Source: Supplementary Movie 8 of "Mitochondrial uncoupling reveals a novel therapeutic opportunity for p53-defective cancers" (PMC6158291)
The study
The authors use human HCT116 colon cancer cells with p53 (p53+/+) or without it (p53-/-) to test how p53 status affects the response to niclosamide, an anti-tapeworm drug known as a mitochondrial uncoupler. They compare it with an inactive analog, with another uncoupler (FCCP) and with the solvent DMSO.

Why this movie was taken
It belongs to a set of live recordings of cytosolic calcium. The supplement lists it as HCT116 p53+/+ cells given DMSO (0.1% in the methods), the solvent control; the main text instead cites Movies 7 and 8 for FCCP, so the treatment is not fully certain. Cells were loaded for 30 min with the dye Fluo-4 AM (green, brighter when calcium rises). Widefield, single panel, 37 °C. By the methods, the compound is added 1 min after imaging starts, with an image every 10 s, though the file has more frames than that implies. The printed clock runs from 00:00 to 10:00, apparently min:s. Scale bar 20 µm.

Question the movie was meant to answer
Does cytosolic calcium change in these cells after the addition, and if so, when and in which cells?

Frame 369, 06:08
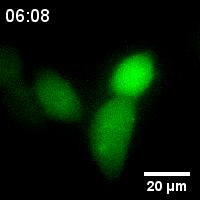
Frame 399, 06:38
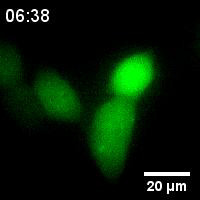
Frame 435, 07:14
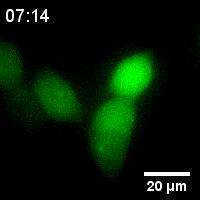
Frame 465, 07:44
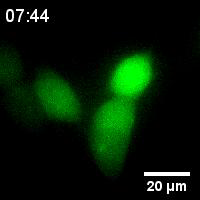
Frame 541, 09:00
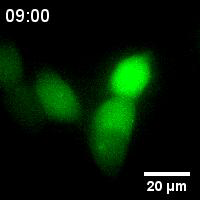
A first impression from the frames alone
Late calcium changes run backwards: slow ramps ended by faster falls in three separate places. Seen: the far half gains over about two minutes (about 04:40 to 06:48), then loses almost a third within about 26 s. The edge cell gains from about 06:18 to 07:18, then loses almost half in about 16 s. The oval cell drifts up from about 06:00, then drops by about a fifth in 6 s (09:12-09:18). The three falls occur at different times and within cell outlines. Established: release through IP3 receptors usually gives a fast rise and slower decay, as a calcium transient limited by pumps. Inference: a reversed sawtooth suggests slow entry or leak until a threshold switches on removal or closes entry, for example delayed calmodulin activation of the plasma-membrane pump, or pulsed mitochondrial uptake. The last would be of interest in a study of uncouplers. The early oval transient (01:04-01:40) is nearly symmetric, so the waveform seems to change with time. The edge cell's second rise ends with a quick upstroke, so the pattern is not universal.

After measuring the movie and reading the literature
Some late calcium rises end faster than they begin
In a control recording of colon cancer cells, three of five measurable cells late on show a calcium fall steeper than any rise, but the other two show the opposite and the whole recording has no such bias, so it looks like ordinary variety in calcium activity.

What cannot be tested comes first: the movie has no perturbation, no second dye and no organelle sensor, so neither the cause of the calcium falls nor their mechanism can be established.

Fluo-4 reports cytosolic calcium. The reader saw three late rises that end faster than they begin and proposed a threshold that switches on removal. The falls are there. After 360 s, 3 of 5 unsaturated cells (far, edge, oval) have a steeper fall than rise, whichever way the region is shifted; 2 of 5 (near, dim neighbour) have the reverse. Sharpness is flat, shifts are half a pixel or less, and the main change stays within one cell, although small simultaneous changes occur elsewhere.

The description needs narrowing. Only the far region is a ramp: 73 to 120 grey levels in 128 s, then a 31% loss in 26 s. The edge cell rises in 30 s and holds for 30 s; the oval cell rises in steps and holds for about 90 s. The far and near halves follow independent time courses after 360 s, with a step at a fixed row that is already visible early, so they are probably two cells.

Over the whole movie it is not a rule: 6 of 15 events fall faster and 9 of 15 rise faster, and rise-faster leads in 9 of 9 settings. None of the 5 other movies opened shows it as a rule, though single cases occur, and Movie 6 leans that way at loose settings. As a check, the measure finds the classic fast-rise shape in 9 of 9 regions of the burst in Movie 4; stricter windows give 8 of 8, and loose ones 8 of 10.

Evidence against my reading: late events are tied or lean to fast falls, never the reverse, and the early-to-late difference goes the reader's way, but p is 0.14 to 1.0. The oval cell passes both time-reversal tests; far and edge do not.

I favour ordinary, variable calcium activity. A plateau should fall at pump speed when its source closes, so an added switch is not required; this is inference. No undershoot was seen, but that does not exclude pump modulation.

The nearest paper opened, PMC12341962, describes changing waveforms and broad spikes that end by a fall in stimulated HEK293 knockouts. What remains new is a minor description in HCT116 cells. The source paper calls DMSO unchanged, yet its Fig. 5a line has bumps near 95 and 405 s resembling this movie. Both pages of Supplementary Fig. 5 show no DMSO time course. The movie list is unreliable for Movies 4 and 5.

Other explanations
(1) Delayed calmodulin activation of the plasma-membrane pump or another threshold-like removal/closure step: ~9%. For: pump modulation over tens of seconds is cited in PMC11234650; falls take 12-26 s. Against: no undershoot, a possible though not obligatory sign of an overactive pump: far 73.7 before, 76.1 after; edge 34.0, 36.6; oval 85.3, 85.7. Pump versus closed entry cannot be separated. (2) Pulsed mitochondrial uptake: ~3%; no mitochondrial readout, not testable. (3) Focus, motion, bleaching or codec: ~8%. Against: flat sharpness, small shifts, single-cell confinement. For: widefield, clipped background, small shared changes; a calcium-insensitive channel is missing. (4) Dye-provoked activity: BAPTA-type fluo-4 provokes spikes of tens of seconds in neurons (PMC2835761). It concerns the cause and is compatible with the best reading; not testable here. (5) FCCP in this movie: unlikely, since no burst follows 60 s, unlike Movie 7; treatment rests on the list and on this.

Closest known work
Nearest, opened: PMC12341962: carbachol-stimulated HEK293 lacking STIM1/2; spikes give way to broad spikes within one recording, modelled as an upper branch that falls to a lower one. Same: changing waveform and a high phase ended by a fall. Differs: agonist, knockouts, cell type; rise/fall rates were not its subject in the passages read. PMC11234650, opened: pump activity shapes store-operated signals; it cites Bautista 2002 and Paszty 2015, which I did not open. Same: candidate mechanism; differs: evoked entry. PMC5660277, opened: HCT116 oscillations in low sodium, fura-2. Same cell line; provoked. PMC2835761, opened: fluo-4-provoked spikes in neurons. PMC5021255, abstract only: oscillations differ in duration, shape and baseline. Left as new: only a small description of such variety in HCT116 cells in a nominal solvent control.

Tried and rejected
General reversed-sawtooth rule: rejected by counts (6 of 15 fall-faster). Shared focus or illumination step: not favoured, not fully excluded. Codec block edge as the cause of the straight line in the elongated body: not favoured, since it separates independent time courses. Early-to-late waveform change: direction agrees with the reader, not significant in 9 of 9 settings. Undershoot: none seen. Identifying Movie 8 with the Fig. 5a DMSO line: suggestive only. Limits: the saturated cell cannot be judged; automatic regions in other movies sometimes merge cells; small counts; events in one cell are not independent, so the binomial and Fisher values are rough.

